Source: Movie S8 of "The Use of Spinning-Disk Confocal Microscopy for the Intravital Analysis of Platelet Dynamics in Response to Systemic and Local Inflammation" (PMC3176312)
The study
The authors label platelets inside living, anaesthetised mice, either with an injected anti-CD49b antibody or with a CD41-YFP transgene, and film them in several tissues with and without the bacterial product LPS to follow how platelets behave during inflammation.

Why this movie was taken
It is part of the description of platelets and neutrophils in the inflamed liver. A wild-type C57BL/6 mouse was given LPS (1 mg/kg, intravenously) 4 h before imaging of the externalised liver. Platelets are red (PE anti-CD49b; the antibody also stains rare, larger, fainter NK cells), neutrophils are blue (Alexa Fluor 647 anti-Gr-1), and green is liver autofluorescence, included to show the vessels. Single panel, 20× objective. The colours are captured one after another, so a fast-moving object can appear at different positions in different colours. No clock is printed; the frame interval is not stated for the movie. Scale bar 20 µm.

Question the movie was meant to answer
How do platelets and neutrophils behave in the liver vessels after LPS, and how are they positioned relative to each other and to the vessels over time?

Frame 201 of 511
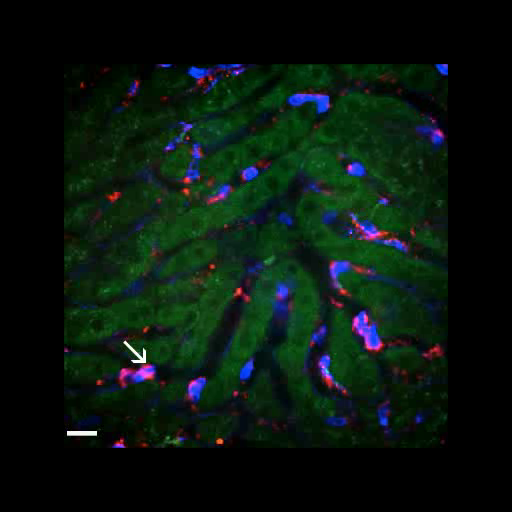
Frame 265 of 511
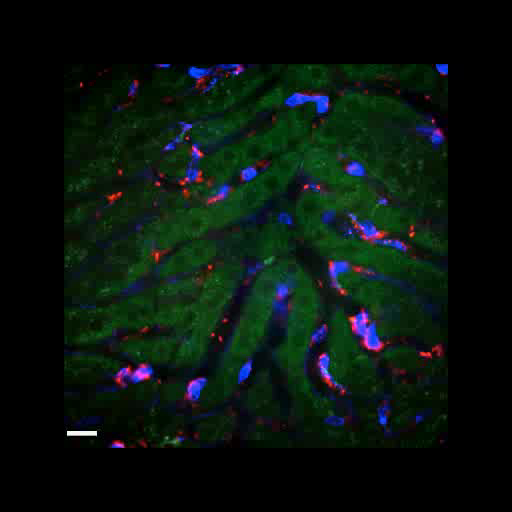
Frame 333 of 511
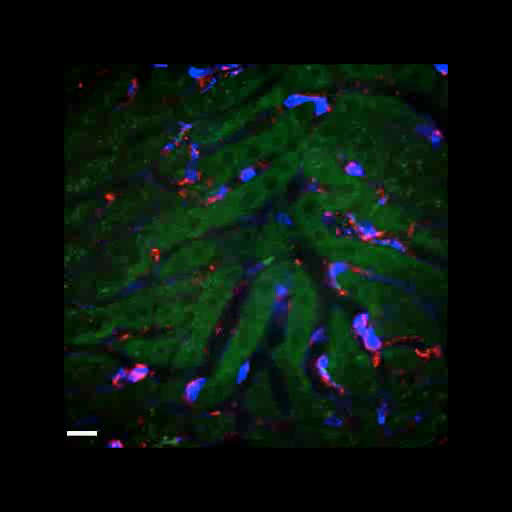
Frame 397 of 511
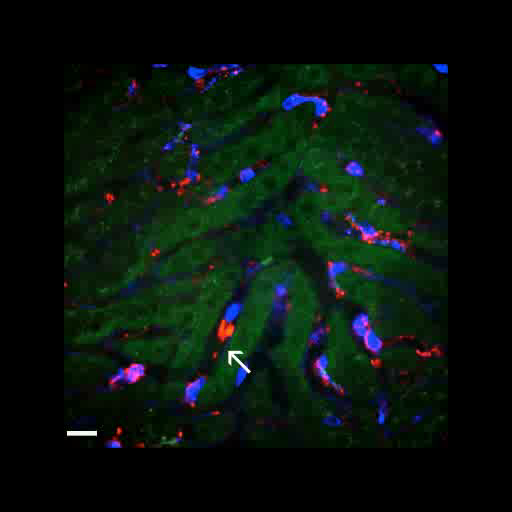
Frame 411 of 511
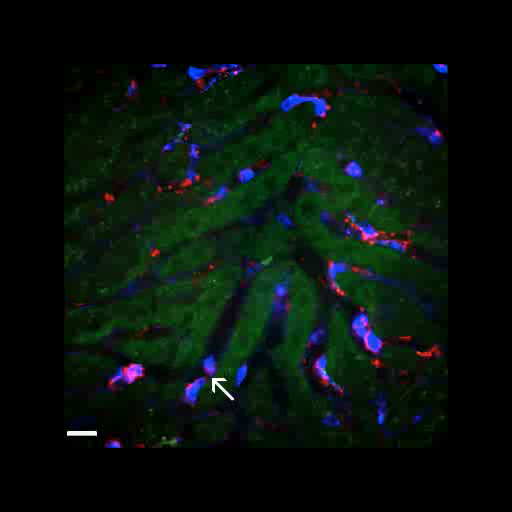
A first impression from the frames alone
Both neutrophils seen to arrive by this route stop at a neutrophil already held there. Seen: the first newcomer lodges against the side-branch resident by 174, and the second stops just upstream of the wedge-shaped cell by 405 and closes up to it by 449-507. Neither stops in the long open stretch. The same corner let the first cell pass but held the second, after the wedge cell had changed shape and the side branch had gained a neutrophil. Inference: an arrested cell may seed further arrest by narrowing the lumen, reducing flow or offering adhesive surface, so occlusion could grow from a few sites. Two events cannot exclude coincidence or a shared vessel narrowing.

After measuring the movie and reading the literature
Two arriving neutrophils both halt beside stationary ones
In one film of an inflamed mouse liver, 2 of 2 neutrophils carried down one small vessel came to rest against or just short of a neutrophil already held there, but whether the held cells caused this was not tested and two events are too few to tell.

What would decide the reader's idea could not be run: many arrivals mapped against vessel shape, flow at each site, and blocked adhesion. What can be said is narrower. In this one film, 2 of 2 neutrophils seen entering by one straight sinusoid stopped at, or just short of, a neutrophil already held there.

The film holds about 85 acquisitions, each repeated for six file frames and about 2.3 s apart judging from Fig S6. The first newcomer crosses the straight stretch, overlaps the wedge-shaped cell at the corner for one acquisition, and comes to rest against the side-branch resident. Blue area there rises from about 110 to about 190 µm² and stays so to the end, roughly 130 s later. The second moves at least 37 µm in one interval, stops about 5 µm short of the wedge cell, and closes the gap over 7-9 acquisitions.

Cause is untested. A neutrophil-sized footprint slid along the route touches a resident at 8-10% of positions and lies within 5 µm at 28%; both stops arise by chance about 2-8% of the time. That disfavours uniform stopping, though the pattern was chosen after it was seen. It does not separate resident from site: both stops are at a bend or branch, where flow may be slow. I favour shared sites, at about 55%.

Evidence points both ways. For the reader: the first pair ends flush, the open stretch held neither cell, and platelets became scarcer upstream after the second arrest (22% of acquisitions against 40-47%), though counts are small. One S5 newcomer stopped 5.4 µm from a resident. Against: the first newcomer overlapped the wedge cell and moved on; the second halted before contact; the feeding vessel had not narrowed beforehand. In S7 a platelet-coated neutrophil halted for seven acquisitions about 10 µm or more from any neutrophil-sized object, then left; a small blue patch, probably wall staining, lay nearer. A possible S5 arrival sat 16-18 µm from neighbours, but may be a focus change. S10 and untreated S2 had no arrivals.

The paper calls these cells circulating, with little wall interaction; Fig S6 nonetheless shows the first ending against the resident, without comment. The nearest opened work shows lung clusters enlarging as circulating neutrophils stop; neutrophil-on-neutrophil tethering and direct arrest in sinusoids are also known. What remains is a small, accurate, uncommented detail.

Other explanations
(1) Resident physically blocks or narrows the lumen, so arrest seeds arrest (about 25%). FOR: event 1 ends flush against the resident and stays; the low chance figures above; after event 2 platelets appear in the feeding sinusoid in 22% of acquisitions against 40% and 47% before. AGAINST: few counts (about 17 acquisitions) and fading, compressed images; platelets still appear upstream near the end; no flow measured; the second cell first stopped short of contact.
(2) Platelet-bridged or direct neutrophil-neutrophil adhesion (about 14%). FOR: newcomers carry platelet aggregates, residents carry platelets, red lies between the first pair at f164-169. AGAINST: sequential colour capture displaces red from blue while cells move; the first newcomer passed the platelet-bearing wedge cell. No blockade data.
(3) Pure coincidence (about 6%). FOR: n of 2 and selection after the fact. AGAINST: null 0.02-0.08.
(4) Artefact of repeated frames, drift or arrows: excluded for the arrests by arrow masking, persistent area doubling and Fig S6.

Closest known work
Nearest opened: PMC8089477 (passages): in lung microvessels neutrophil clusters enlarge as circulating neutrophils carrying E. coli stop there. Same: clusters growing by arriving cells. Differs: lung, bacteria-driven, quantified. Left as new here: only that 2 of 2 platelet-coated newcomers on one route of one LPS-treated liver stopped beside residents. PMC5437312 (opened, passages): neutrophils tether to rolling neutrophils through L-selectin-PSGL-1; mutant clusters grow and break without permanently occluding venules. Differs: venules, rolling, mutant mice. PMC4330908 (opened, passages): neutrophils arrest in liver sinusoids without rolling, largely by CD44-hyaluronan, selectins not contributing; supports direct wall arrest. PMC3176312 (source, passages and two figures): pictures event 1 without comment. PMC2193449 (secondary capture in vivo) was unavailable, not read. PMC1550823: abstract opening in search only.

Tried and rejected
Lasting-arrival search over five films: it found both known events (positive control), but many S5 hits were shape change, crawling, drift or focus, so no pooled statistic was made. S5 (318,383): gap 16-18 µm would count against the claim, but a faint out-of-focus cell was beside it beforehand. Narrowing of the feeding sinusoid before event 2: none seen; branch widths too unstable to use. Platelet counts as a flow proxy: fall in the direction of blockage, too few to rely on. Two scripts failed on a wrong scale-bar crop. Searches found no direct sinusoid precedent. Not run: flow, 3D position, arrest mapping across mice, adhesion blockade.

